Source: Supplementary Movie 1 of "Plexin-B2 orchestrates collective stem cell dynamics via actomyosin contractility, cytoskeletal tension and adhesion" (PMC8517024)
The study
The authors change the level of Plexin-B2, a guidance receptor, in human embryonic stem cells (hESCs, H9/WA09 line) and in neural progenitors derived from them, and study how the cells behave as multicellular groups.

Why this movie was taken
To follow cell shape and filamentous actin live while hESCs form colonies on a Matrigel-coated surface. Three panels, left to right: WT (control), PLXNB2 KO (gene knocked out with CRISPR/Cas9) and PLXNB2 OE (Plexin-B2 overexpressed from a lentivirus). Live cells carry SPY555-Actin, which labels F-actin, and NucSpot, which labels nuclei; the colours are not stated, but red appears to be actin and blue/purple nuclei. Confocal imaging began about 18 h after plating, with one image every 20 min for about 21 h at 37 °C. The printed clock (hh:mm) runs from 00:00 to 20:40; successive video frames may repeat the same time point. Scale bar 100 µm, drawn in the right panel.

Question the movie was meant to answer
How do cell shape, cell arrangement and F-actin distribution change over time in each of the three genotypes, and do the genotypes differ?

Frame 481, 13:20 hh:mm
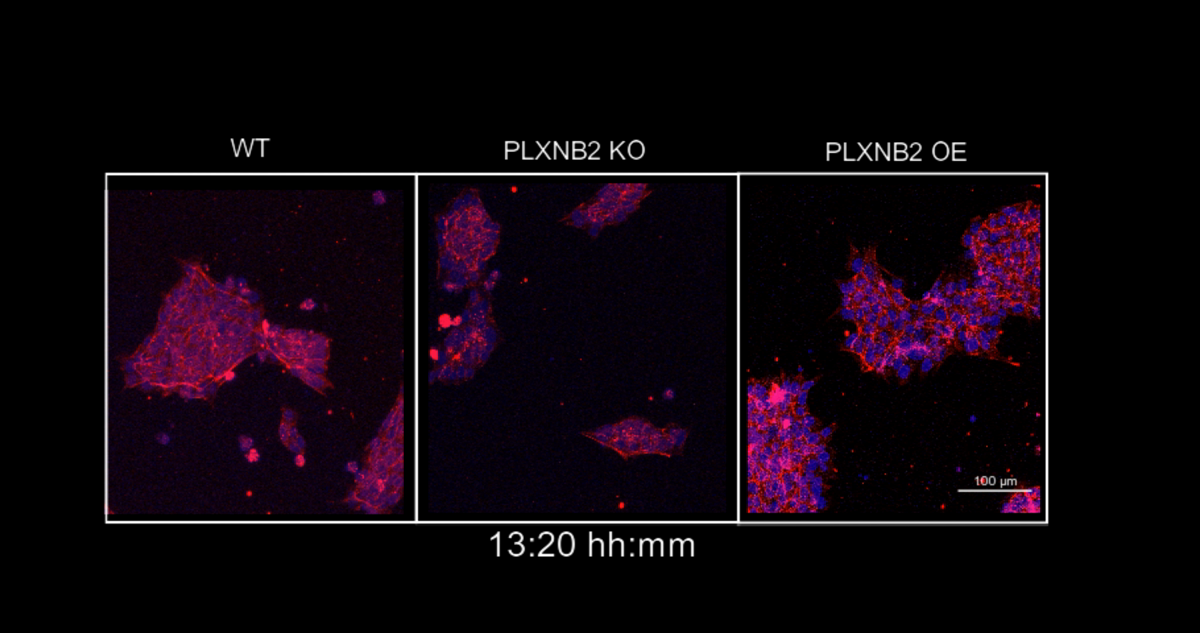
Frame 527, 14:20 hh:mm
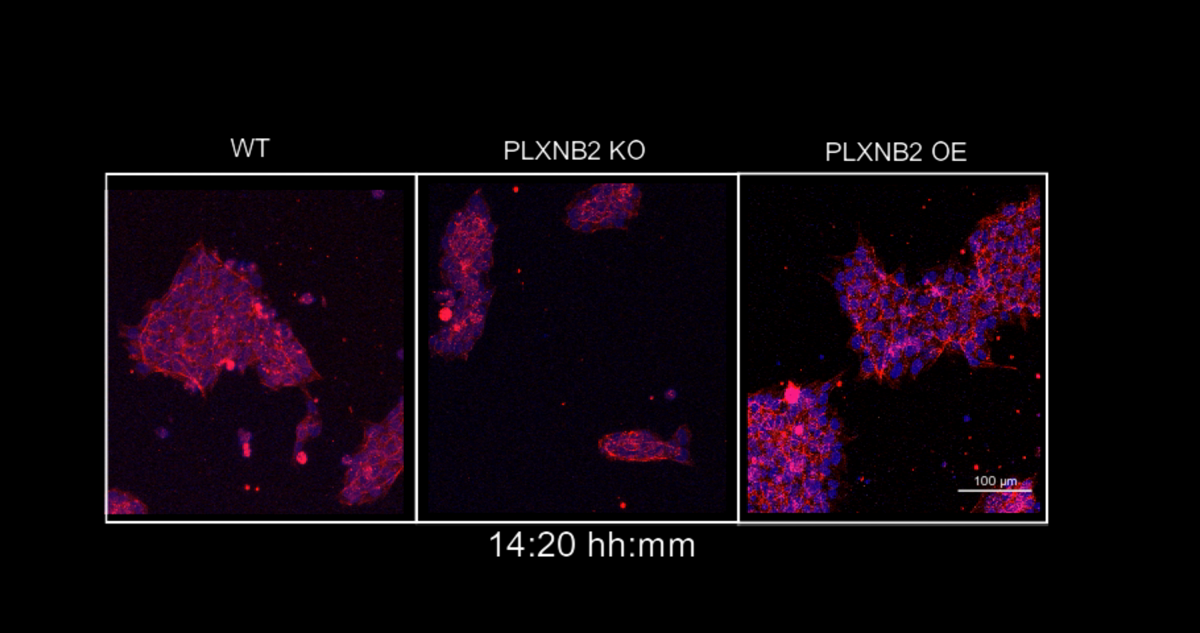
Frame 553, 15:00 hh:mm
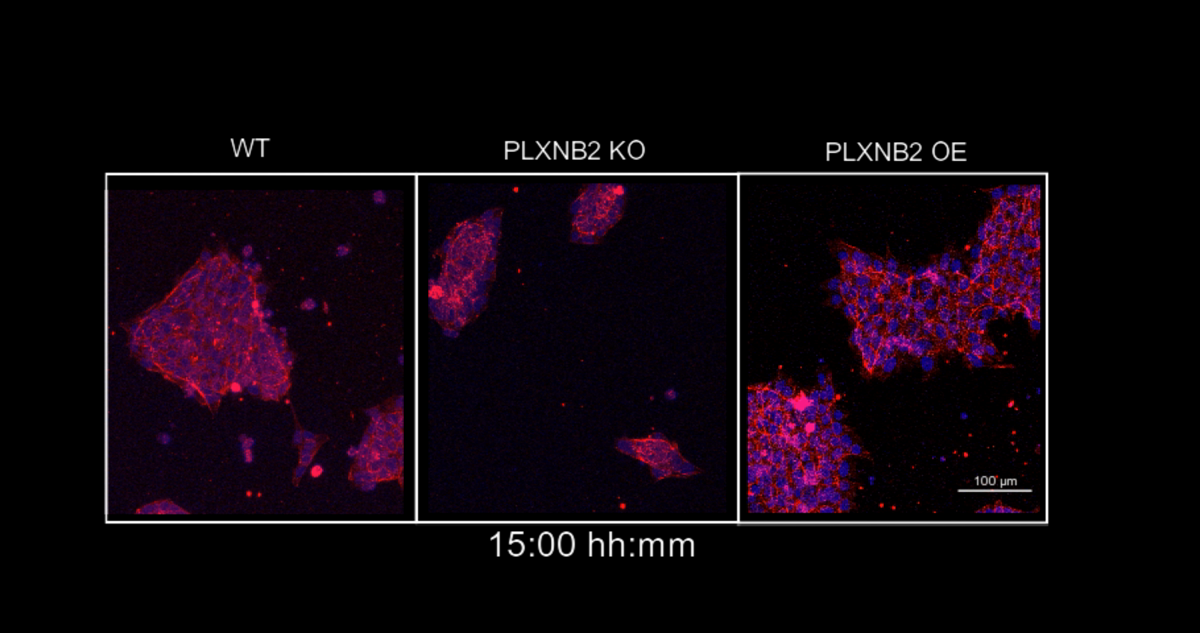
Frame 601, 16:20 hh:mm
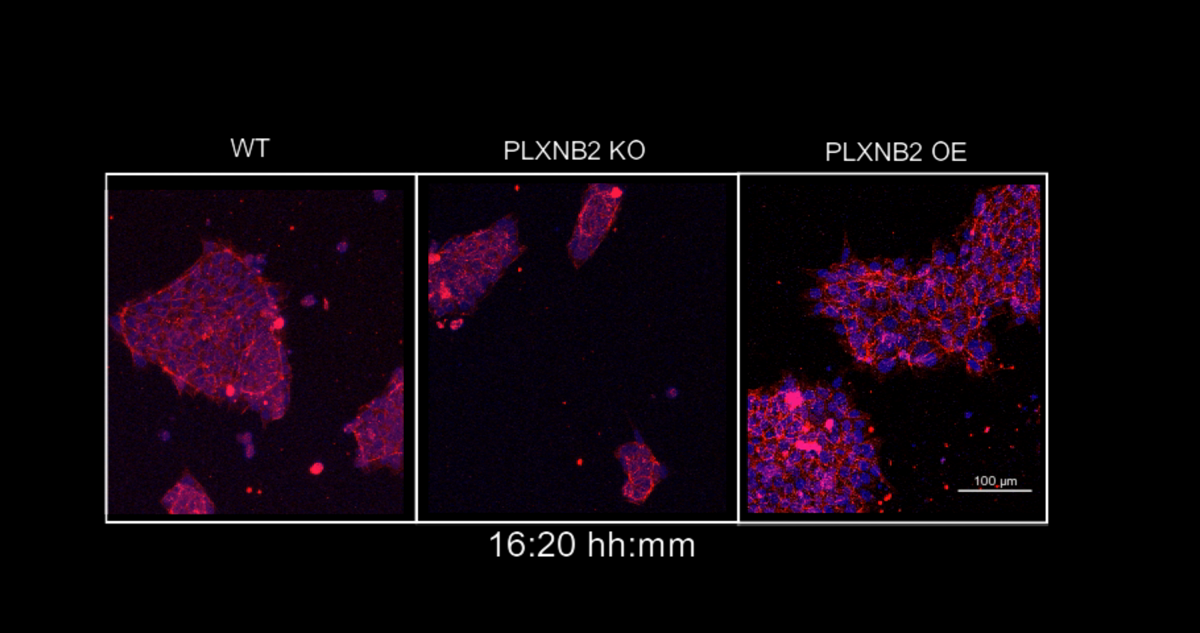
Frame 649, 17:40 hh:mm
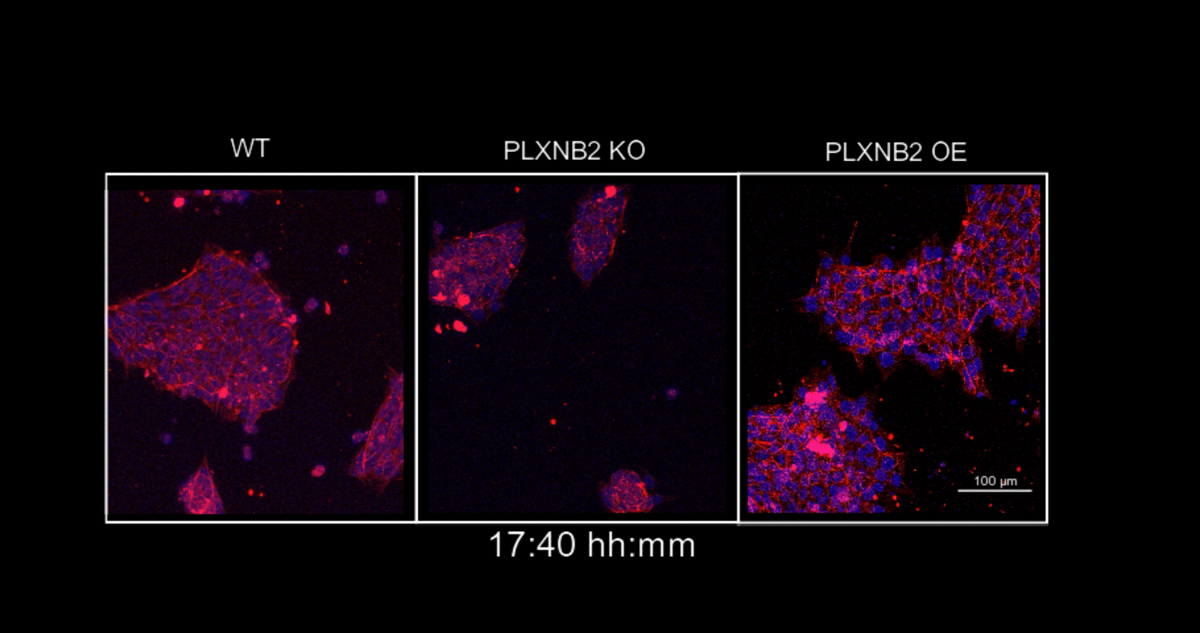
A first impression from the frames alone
Two large OE sheets face each other across a narrow gap for hours without merging. Seen: from about 13:20 to 20:40 both margins send spikes or cells into the gap. The nearest approaches, around 14:20 and 19:00-19:20, are followed by renewed separation. WT tips join within about two hours of close approach and merge by 14:20. Established: plexins are semaphorin receptors and can mediate repulsive or de-adhesive responses. Inference: high Plexin-B2 may add contact repulsion between separate sheets even though cohesion inside each sheet is strong. Against this, an OE cluster did rejoin the central mass at 03:40-04:00, so any repulsion is not absolute and could depend on sheet size, time or geometry.

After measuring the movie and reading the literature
Slow joining of two stem-cell sheets, repulsion unsupported
One pair of Plexin-B2-overexpressing stem-cell sheets approached and drew back for about six hours, but the gap was shrinking and held an actin bridge in the last image, and a normal pair also touched and drew back before merging, so one slow encounter does not show that the sheets repel each other.

What the movie cannot do comes first. Repulsion needs many matched encounters, ligand or receptor tests, faster imaging and footage after 20:40; none exists here. Everything below rests on one late OE pair, one WT pair, one KO pair and one early OE pair.

When colonies grow toward one another they usually touch and fuse. The first reader saw two OE sheets face each other for hours and proposed repulsion.

The approach and retreat is real. The body gap swings between about 24 and 50 um from 14:20, narrows to 10 um near 19:20, reopens to 26 and ends at 6 um.

Three parts of the reading need correcting. The 14:20 approach is not a contact: the joining actin is only 2.7 or less above background. The gap is shrinking, by 3.1-4.7 um/h at four equal thresholds. And the last time point holds an actin bridge about 40 above background; at two thresholds the sheets are one object, at two a 4-8 um gap remains. They are bridged, not shown merged.

The controls do not separate the genotypes cleanly. The WT pair bridges at frame 415, loses the bridge at 427 and joins around 463; the KO pair bridges at 451 and is one body by about 511 (seen). Another OE pair thinned and rejoined by frame 127, but probably never fully parted.

Some numbers go the other way. OE reopened twice after a bridge, WT once, KO never. OE took 7 time points from a firm bridge to joining, or 13 from a faint one; WT took 4 and KO about 5. An unstable edge measure also hints that the lower sheet advances more slowly into the gap than on its free side. One pair of different size and shape cannot assign this to Plexin-B2.

The paper already says clusters collide before coalescing and that OE cells are sluggish in reorganising actin on collision. It shows spiky OE contours, fastest OE edge cells, weaker OE junction recruitment, and calls OE colonies more adhesive. Merging is expected for nearby hESC colonies. Contact repulsion is known for Plexin-B1 between other cell types, while Plexin-B2 can promote aggregation.

Best explanation: ordinary fluctuating closure, truncated by the end of the movie (about 78%, inference). A tension-related delay (12%) or repulsion (7%) is not excluded. What remains new is one gap trace.

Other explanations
1. Non-repulsive delay in OE, from a tensed margin slow to convert touches into junctions. About 12%. FOR: longest time to join (7 or 13 time points against 4 in WT and about 5 in KO); paper calls OE cells sluggish in reorganising F-actin on collision and shows lower membrane E-cadherin and ZO-1 in OE. AGAINST: n = 1, unmatched size, shape and approach.
2. Contact repulsion through Plexin-B2. About 7%. FOR: 2 reopenings after a bridge in OE against 1 in WT and 0 in KO; Plexin-B1 mediates osteoblast-osteoclast contact repulsion. AGAINST: gap shrinks and ends bridged; WT also reopens; paper concludes OE colonies are more adhesive. 20-min sampling cannot link contact to retraction.
3. Artefact of display, threshold or focus. About 3% as main cause. OE background is darker than WT (about 2.5 against 15), so faint protrusions show more in OE; trend and order survive the equal thresholds, though the state at 751 is one object or a 4-8 um gap depending on threshold.

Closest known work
PMC8517024 (source, passages and figures opened): nearest. Same movie; collisions, coalescence and sluggish OE reorganisation are reported. Left as new: only this pair's gap trace and reopening count, n = 1.
PMC5482063 (passages opened): Plexin-B1 contact repulsion of osteoblasts by Sema4D-bearing osteoclasts, retraction in minutes; different receptor and cell types.
PMC1215486 (passages opened): Plexin-B2 promotes NIH-3T3 aggregation to a smaller extent than B3, the opposite direction to repulsion.
PMC6814789 (passages opened): merging of nearby hESC colonies is expected and timed; no Plexin-B2 and no touch-and-retreat trace.
PMC4110749, PMC7846610: abstracts only.

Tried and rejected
Advance of facing against free margins: facing-edge estimate unstable (step SD 12-16 um), not used; taken at face value it gives upper facing edge +14.9 um/h into the gap, lower facing edge only 3.7 um/h, against 17.4 um/h for the lower sheet's free right edge, which could be read as slowing at the gap and goes against my reading. Panel-specific thresholds were replaced by an equal background-subtracted threshold. At that call's threshold 55 the KO seeds fail in several frames, and the low WT threshold returns false gaps after merger (475, 487); both ignored. A clump near the lower margin at 691 and by the upper one at 697-703 might have crossed the gap or floated; not claimed. Its landing may also inflate the approach at 703.

